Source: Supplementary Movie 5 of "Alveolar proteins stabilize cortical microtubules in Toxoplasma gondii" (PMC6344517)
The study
GAPM1a is a membrane protein of the inner membrane complex, the layer of flattened vesicles under the parasite's plasma membrane. The authors tag it with an auxin-inducible degron (AID), so that adding the plant hormone IAA degrades it, and test what it does in the parasite's life cycle.

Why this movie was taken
It is the no-IAA condition in a set of three films (parental strain, GAPM1a-AID untreated, GAPM1a-AID after 18 h of IAA). Human foreskin fibroblasts infected with GAPM1a-AID tachyzoites were given 500 µM zaprinast, a compound used to trigger parasite egress, and filmed live at 37 °C. Green should be the mNeonGreen on GAPM1a-AID; grey is the transmitted-light image of host cells and parasites. Single panel. The printed clock runs from 0 to 115 s over 116 frames, about 1 s per frame; when zaprinast was added relative to 0 s is not stated. The scale bar is probably 10 µm, as in the matching figure.

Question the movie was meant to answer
How do untreated GAPM1a-AID parasites and their host cells behave after zaprinast, and when?

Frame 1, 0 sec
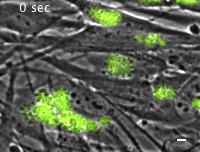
Toxoplasma tachyzoites are growing here inside human fibroblasts, each group dividing within its own parasitophorous vacuole, a membrane compartment built at invasion. GAPM1a-AID-mNeonGreen marks the inner membrane complex under each parasite's plasma membrane, the layer that also anchors the gliding motor. With no IAA the fusion should persist, and its strong signal in the vacuoles agrees.

In other work, zaprinast blocks parasite phosphodiesterases, so cGMP rises, protein kinase G is activated and calcium is released. Micronemes then secrete adhesins and the perforin-like protein PLP1, which permeabilises the vacuole membrane, while actomyosin motility drives the parasites out through the host cell. The film tests whether parasites carrying the tagged protein respond this way, and how fast.

For now the parasites appear to be still inside. They sit in compact groups with mostly well-defined borders, and I see no clearly isolated tachyzoites between them. The largest mass is probably several vacuoles crowded together beside a host nucleus, recognisable by its dark nucleoli; its looser, dimmer edge could be parasites out of focus or early loosening, which one frame cannot separate. The fibroblasts remain elongated and spread, so host collapse is not evident. Because zaprinast timing is unstated, signalling may already have begun.

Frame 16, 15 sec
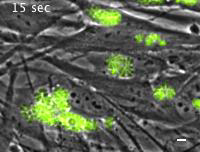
The first parasites are activating, beginning in the smallest cluster beside the large mass. It stays compact for about 6 s and loosens from about 7 s; by 15 s its GAPM1a signal is dimmer and patchier, and the cluster has shifted away from its neighbours, opening a gap. Its parasites are probably starting to move, which fits calcium-driven motor activity, but I cannot resolve individual gliding cells or tell whether the vacuole membrane has already been permeabilised.

From about 13–14 s the vacuoles of the large mass begin to stir within their outlines, and the rosette follows almost at once. At 15 s, small refractile spots also appear along the edges of the large mass, toward the host nucleus and around the loosened cluster. They could be parasite ends pushing outward or host membrane being deformed.

The vacuoles farther away still look unchanged, so the response is staggered by several seconds even though all were presumably exposed to the same drug. The adjacent host nucleus keeps its shape and its nucleoli their full contrast, and the fibroblasts stay spread, so parasite movement is preceding any visible change in that host.

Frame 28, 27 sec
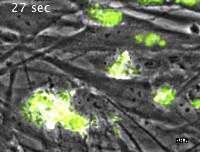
Activation has now spread from the first cluster to neighbouring vacuoles, and parasites are dispersing. The small cluster splits by about 19–21 s and its pieces draw apart, while parasites at the near end of the large mass also separate. From 19 s the intact rosette loses its radial order, and by 23–27 s it is a peaked clump beside a grainy patch it formerly occupied. The vacuole beside another host nucleus follows, changing from two lobes to one clump by 25–27 s. This loss of packing fits motors switching on across each vacuole.

The large mass and rosette turn highly refractile from about 18–20 s, some 5 s after they began to stir. Parasites brighten in the same way without dispersing in the companion IAA-treated film, so piling up by motility is not needed; loss of solutes from permeabilised vacuoles and host could raise their contrast. Nucleoli beside the large mass keep their contrast until about 21 s and lose roughly half of it by 27 s, much faster than the slow fading across parasite-free host cells, so that host is probably now affected, though I see no wholesale collapse.

The uppermost full vacuole starts to loosen at one end from about 24 s and the three-part group has barely begun to rearrange, so asynchrony persists. GAPM1a remains on the dispersing parasites.

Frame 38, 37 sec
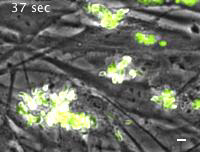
Egress motility has now recruited nearly every vacuole in full view. In the large mass, tachyzoites push outward along most of the free edge: a few blunt ends protrude by 30–32 s, and by 37 s a fringe of curved, separate bodies surrounds a thinning, grainy interior. This fits motors driving parasites away from the vacuole centre. The rosette breaks into individual cells, one lying apart by 37 s. The uppermost full vacuole opens further, turns refractile from about 33 s and becomes V-shaped, while the three-part group rearranges, its smallest lobe merging with the middle one by about 33 s, but does not yet turn refractile.

Near the first cluster, an oval parasite outlined by GAPM1a advances a few micrometres between 34 and 37 s, compatible with gliding and an intact inner membrane complex.

The refractility now resolves onto individual parasites, so pile-up alone does not explain it; emergence from host cytoplasm or host solute loss could contribute. In the host nucleus beside the rightmost parasites the nucleoli lose half their contrast by about 30 s and the nucleus looks speckled, possibly from host permeabilisation, yet the fibroblasts remain spread. Which parasites have crossed the host membrane is unclear.

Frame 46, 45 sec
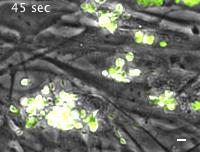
Parasites have moved from loosening to individual escape. At the large mass, a slender tachyzoite leaves the outer edge at about 38 s and travels roughly two body lengths by 42 s, close to 3 µm/s if the bar is 10 µm. It then looks round and bright, probably because it tipped upright. A second, slender parasite follows from the same edge and reaches it at about 45 s, so the oval outline seen then is two overlapping cells. Others separate along the same edge, while beyond the first cluster a GAPM1a-outlined parasite advances about one body length over the interval. Such directed movement fits actomyosin gliding better than passive drift.

The rosette sheds several cells outward, and the uppermost full vacuole splits into separate bodies. The three-part group turns refractile in one larger lobe from about 38 s and in the other by 45 s; the third barely changes. Dispersal is uneven: a lobe of the large mass rounds into a dense clump, perhaps parasites still confined or overlapping, with saturation hiding individuals.

The host cytoplasm beside the mass is grainier, but the fibroblasts remain spread, so parasites are scattering without wholesale host collapse. Separation alone does not prove they have crossed the host plasma membrane.

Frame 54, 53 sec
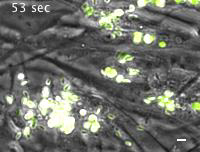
Parasites are now dispersing from nearly every activated vacuole, while the latest vacuoles are only starting. The uppermost full vacuole sheds cells toward the three-part group from about 48 s and is a loose scatter by 53 s. The rosette has split into small separated groups. Beyond the first cluster, the leading tachyzoite advances about one body length in 8 s, roughly 1 µm/s if the bar is 10 µm, slow but plausible for gliding. Outside the outer edge of the large mass, the overlapping pair draws apart into two parasites by 49 s, which are separate arrivals and not products of division.

The vacuoles cut by the upper edge begin to stir only at about 44–49 s, turn refractile from about 48–53 s and are breaking up by 52–53 s, the latest clear starts so far. The three-part group's two larger lobes separate but stay rounded, and its third lobe remains compact, as does the rightmost vacuole.

The speckled host nucleus beside the rightmost parasites now looks wrinkled and sharply outlined, consistent with host permeabilisation, yet the fibroblasts stay spread.

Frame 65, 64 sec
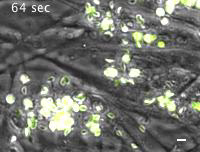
Egress has moved from vacuoles breaking open to tachyzoites leaving one at a time, and even late vacuoles are joining. In the three-part group, one larger lobe pushes out a parasite end from about 57–58 s, and a slender cell protrudes by 64 s. The third lobe stays compact. From the rosette's remnants, one tachyzoite peels away at about 57–58 s, and a second slips into the gap between clumps at 62–64 s. The vacuoles at the upper edge shed bright rounded cells.

The large mass opens into distinct parasites, so part of its earlier solidity was overlap. Beside it, a round cell becomes an oval outlined by GAPM1a, supporting the tipping interpretation. Beyond the first cluster, the leader advances only about 0.6 µm/s while nearby cells barely move, so gliding is probably intermittent.

Near the wrinkled host nucleus, elongated outlines shift position; some of that wrinkling may have been parasites crossing it. The fibroblasts remain spread.

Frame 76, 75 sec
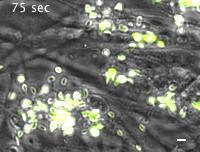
Egress is now mostly free-cell motility, with tachyzoites travelling between former vacuoles. Bright bodies shed at the upper edge move together about 17 µm in 11 s, roughly 1.5 µm/s overall and fastest in the last 3 s. Above the large mass, two overlapping parasites part by 66 s and one glides off at about 1 µm/s. The leader beyond the first cluster makes only about 0.5 µm/s and its neighbours stay put, as expected if each parasite cycles its motor independently.

The slender cell detaches from the three-part group by about 68 s, while parasites from the uppermost vacuole arrive beside both larger lobes, so crowding there no longer means confinement. The third lobe and rightmost vacuole still hold.

The outlines near the wrinkled host nucleus become one GAPM1a-bearing oval, supporting parasites as part of that texture. The nucleus beside the large mass, now uncovered, is grainy and sharply bordered, compatible with permeabilisation or simply unmasking. The fibroblasts remain spread.

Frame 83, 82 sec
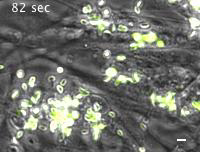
Freed tachyzoites are now gliding, turning and pausing individually, the behaviour expected once surface adhesins couple to the actomyosin motor beneath. Beside the uppermost vacuole, one elongated body travels about 20 µm in 7 s, nearly 3 µm/s, then turns sharply, while a nearby oval swings through roughly a right angle as it advances. At the large mass, a parasite leaves the edge at about 1.5 µm/s and stops against a neighbour by 80 s.

A round cell farther out becomes slender by about 78–80 s and looks round again at 81 s, consistent with lying down and tipping upright. The group at the near end of the large mass opens into separate GAPM1a-outlined ovals, one now over the host nucleus.

The bright upper-edge bodies again shift as a group, so their speed, which I counted as dispersal earlier, may partly reflect a clump carried by fluid. The third lobe and rightmost vacuole still hold, and the fibroblasts stay spread.

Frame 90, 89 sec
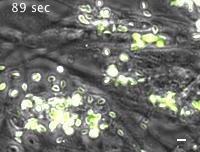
Egressed tachyzoites are now reorienting and crossing each other's paths as much as spreading outward, which fits motors cycling independently in each parasite. Above the large mass, an overlapping pair parts by 83–84 s, then converges again and looks like one round body by 89 s. On the side nearest the three-part group, one apparent parasite resolves into two that end about a body length or more apart.

The oval that swung round beside the uppermost vacuole covers roughly 9 µm by 86 s (about 2 µm/s), then turns and slows beside the larger lobes; the faster elongated body stays near the upper edge, where two parasites lie apart by 84 s. An oval near the rosette becomes round while a round cell beyond the large mass becomes slender, more of the same tipping; in other work tachyzoites twirl when upright (PMC3906025), but rotation is not resolved here.

The largest upper-edge body moves out of view while its small companion lags behind, which weakens my suggestion of a fluid-carried clump. A slender parasite appears beside the third lobe, which itself stays compact, as does the rightmost vacuole. The fibroblasts remain spread.

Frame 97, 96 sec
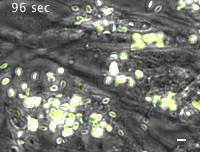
Parasites are now mostly switching between short runs, pauses and upright postures, while remaining clumps still release cells. Above the large mass, the converged pair resolves into two by 90–91 s. One glides away at roughly 3 µm/s and stops against another tachyzoite by 95 s, while its partner stays round until it lies down as a slender cell at 96 s. Such fast starts and stops fit motor and adhesin activity cycling in each cell.

By 95–96 s a GAPM1a-bearing parasite protrudes from the edge of the large mass, but two clumps beside it merge, so release is not simply outward. The vacuole beside the other host nucleus extends a bright body that looks separate by 96 s, and two ovals from the uppermost vacuole draw apart by 92 s.

Near the rosette remnants, a round cell lies down beside its neighbour. The rightmost vacuole still holds, and the fibroblasts remain spread.

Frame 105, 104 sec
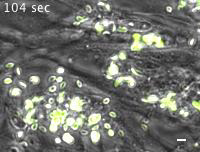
The remaining crowded parasites are now coming apart, while freed ones keep gliding and tipping. At the large mass, one dense clump sheds a GAPM1a-outlined oval by about 100–101 s and opens into an irregular chain, while its neighbour extends an arm by 103–104 s. Another becomes spiky by 103 s, with parasite ends probably pointing outward. The clumps that merged earlier were therefore overlapping cells still able to separate.

Above the mass, an apparently single body bends into a crescent at 101 s and separates into two by 104 s. Near the upper edge, an oval glides about 12 µm at roughly 1.5 µm/s, then looks round, as if upright, by 103 s. A round cell near the rosette remnants becomes a slender crescent at the same time.

The body I called separate beside the other host nucleus now joins a tapered clump, so its release was uncertain. The rightmost vacuole still holds, and the fibroblasts remain spread.

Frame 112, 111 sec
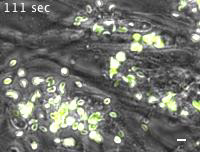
Freed parasites are still switching between gliding, tipping and regrouping, so egress is not ending in simple outward spread. In the large mass, the spiky clump leans into the central group from about 108–109 s and leaves several GAPM1a-outlined ovals on its outer side. Two clumps nearer the host nucleus draw together by 110 s, leaving that nucleus more exposed, while an elongated piece separates by 111 s. The parasites are probably crawling over one another, though overlap at different depths could look the same. Another clump nearby opens into outlined ovals.

Above the mass, a slender cell looks round by 110 s and a round one becomes two-lobed, then pointed. Near the upper edge, a round tachyzoite moves about 10 µm and lies slender by 111 s.

Beside the other host nucleus, the tapered clump sheds a body that stays separate from about 106 s, so release there is now clearer. The rightmost vacuole still holds, and the fibroblasts remain spread.

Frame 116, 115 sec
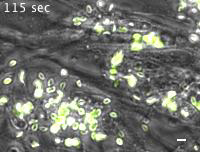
Freed parasites are still running, tipping and separating at the end of the film. At the outer margin of the large mass, one moves roughly 12 µm in 4 s, near 3 µm/s. A round neighbour turns slender by 113 s and meets another by 115 s. The pointed body there proves to be overlapping cells: a GAPM1a-outlined oval emerges at 112 s and is free by 115 s, while another parasite joins the remainder. The clump beside the host nucleus opens into a V by 113–114 s.

The rightmost vacuole may finally be releasing: an outlined oval appears at its edge at 114 s and protrudes clearly by 115 s, though a passing parasite would look the same. The three-part group still has not dispersed; it remains a crowded clump that now includes arrivals from elsewhere.

Untreated GAPM1a-AID parasites thus loosen from about 7 s on this clock, and most visible vacuoles disperse within a minute, fitting functional egress signalling and motility with the tagged protein present. The fibroblasts stay spread despite signs of permeabilisation, so collapse is not needed for dispersal. Crossing of the host membrane was never directly resolved.

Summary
Toxoplasma tachyzoites leave a host cell by coupling a cGMP, PKG and calcium signal to microneme secretion and actomyosin gliding. In other work zaprinast triggers this chain, raising parasite calcium partly through PKG (PMC4850295). The gliding motor is anchored in the inner membrane complex, which GAPM1a-AID-mNeonGreen marks here.

At 0 s the parasites sat in compact vacuoles inside spread fibroblasts. One small cluster loosened from about 7 s, and the large mass and rosette began to stir at 13–15 s, turning refractile at 18–20 s. The uppermost vacuole and the three-part group started at 24–26 s, and the upper-edge vacuoles at about 44–49 s, breaking up from 52–53 s. From 38 s single tachyzoites left the large mass, the first at about 3 µm/s (if the bar is 10 µm). Later, free parasites glided at roughly 0.5–3 µm/s, paused, turned and tipped upright, while remaining clumps opened. The three-part group shed a cell by about 68 s but stayed a clump. Nucleoli beside the large mass lost most of their contrast between about 21 and 30 s, but the fibroblasts stayed spread to 115 s.

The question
Untreated GAPM1a-AID parasites respond within the film: vacuoles loosen from about 7 s, most are dispersing by about 60 s, and individuals glide until 115 s. The three-part group never disperses, and the rightmost vacuole may release a parasite only at 114–115 s. Infected hosts change from about 21–36 s, after parasite movement has begun, without collapsing.

The movie answers the question partly. Behaviour and order are clear in the 0, 37, 75 and 115 s frames. True latency is unknown because the time of zaprinast addition is not stated, and crossing of the vacuole and host membranes is never resolved. The companion films help: parental parasites also turn refractile by about 17 s on their clock and scatter, whereas IAA-treated ones turn refractile but stay in place to 134 s. Untreated tagged parasites thus behave like the parental strain, although one film of each cannot exclude a small effect of the tag.

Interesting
First, vacuoles under presumably the same drug exposure start almost 40 s apart, although parasites within one often loosen together. This could reflect vacuole-level differences in signalling, parasite stage or drug access. I am confident of the asynchrony, not its cause; a calcium reporter with a cell-cycle marker could test it.

Second, parasites turn refractile about 5–15 s after packing loosens, and host nucleoli fade over the same period. The IAA-treated parasites brighten without dispersing, so escape is not required; lower refractive index around them after permeabilisation is the likelier cause, though rounding or focus could contribute. In other work, immobilised parasites permeabilise infected cells through PLP1 (PMC4223073). Parasite-free host cells also lose contrast slowly from 0 s, so only the faster fading near vacuoles counts. Imaging a soluble vacuolar fluorophore with an impermeant host dye, in wild-type and PLP1-deficient parasites, would give the order.

Third, many freed parasites stay near their former vacuoles, stopping, tipping and regrouping. Motors may cycle independently, or host remnants may hold them. The behaviour is fairly clear, the mechanism a guess; three-dimensional tracking with a labelled host membrane, compared with parasites on bare substrate, could separate these.

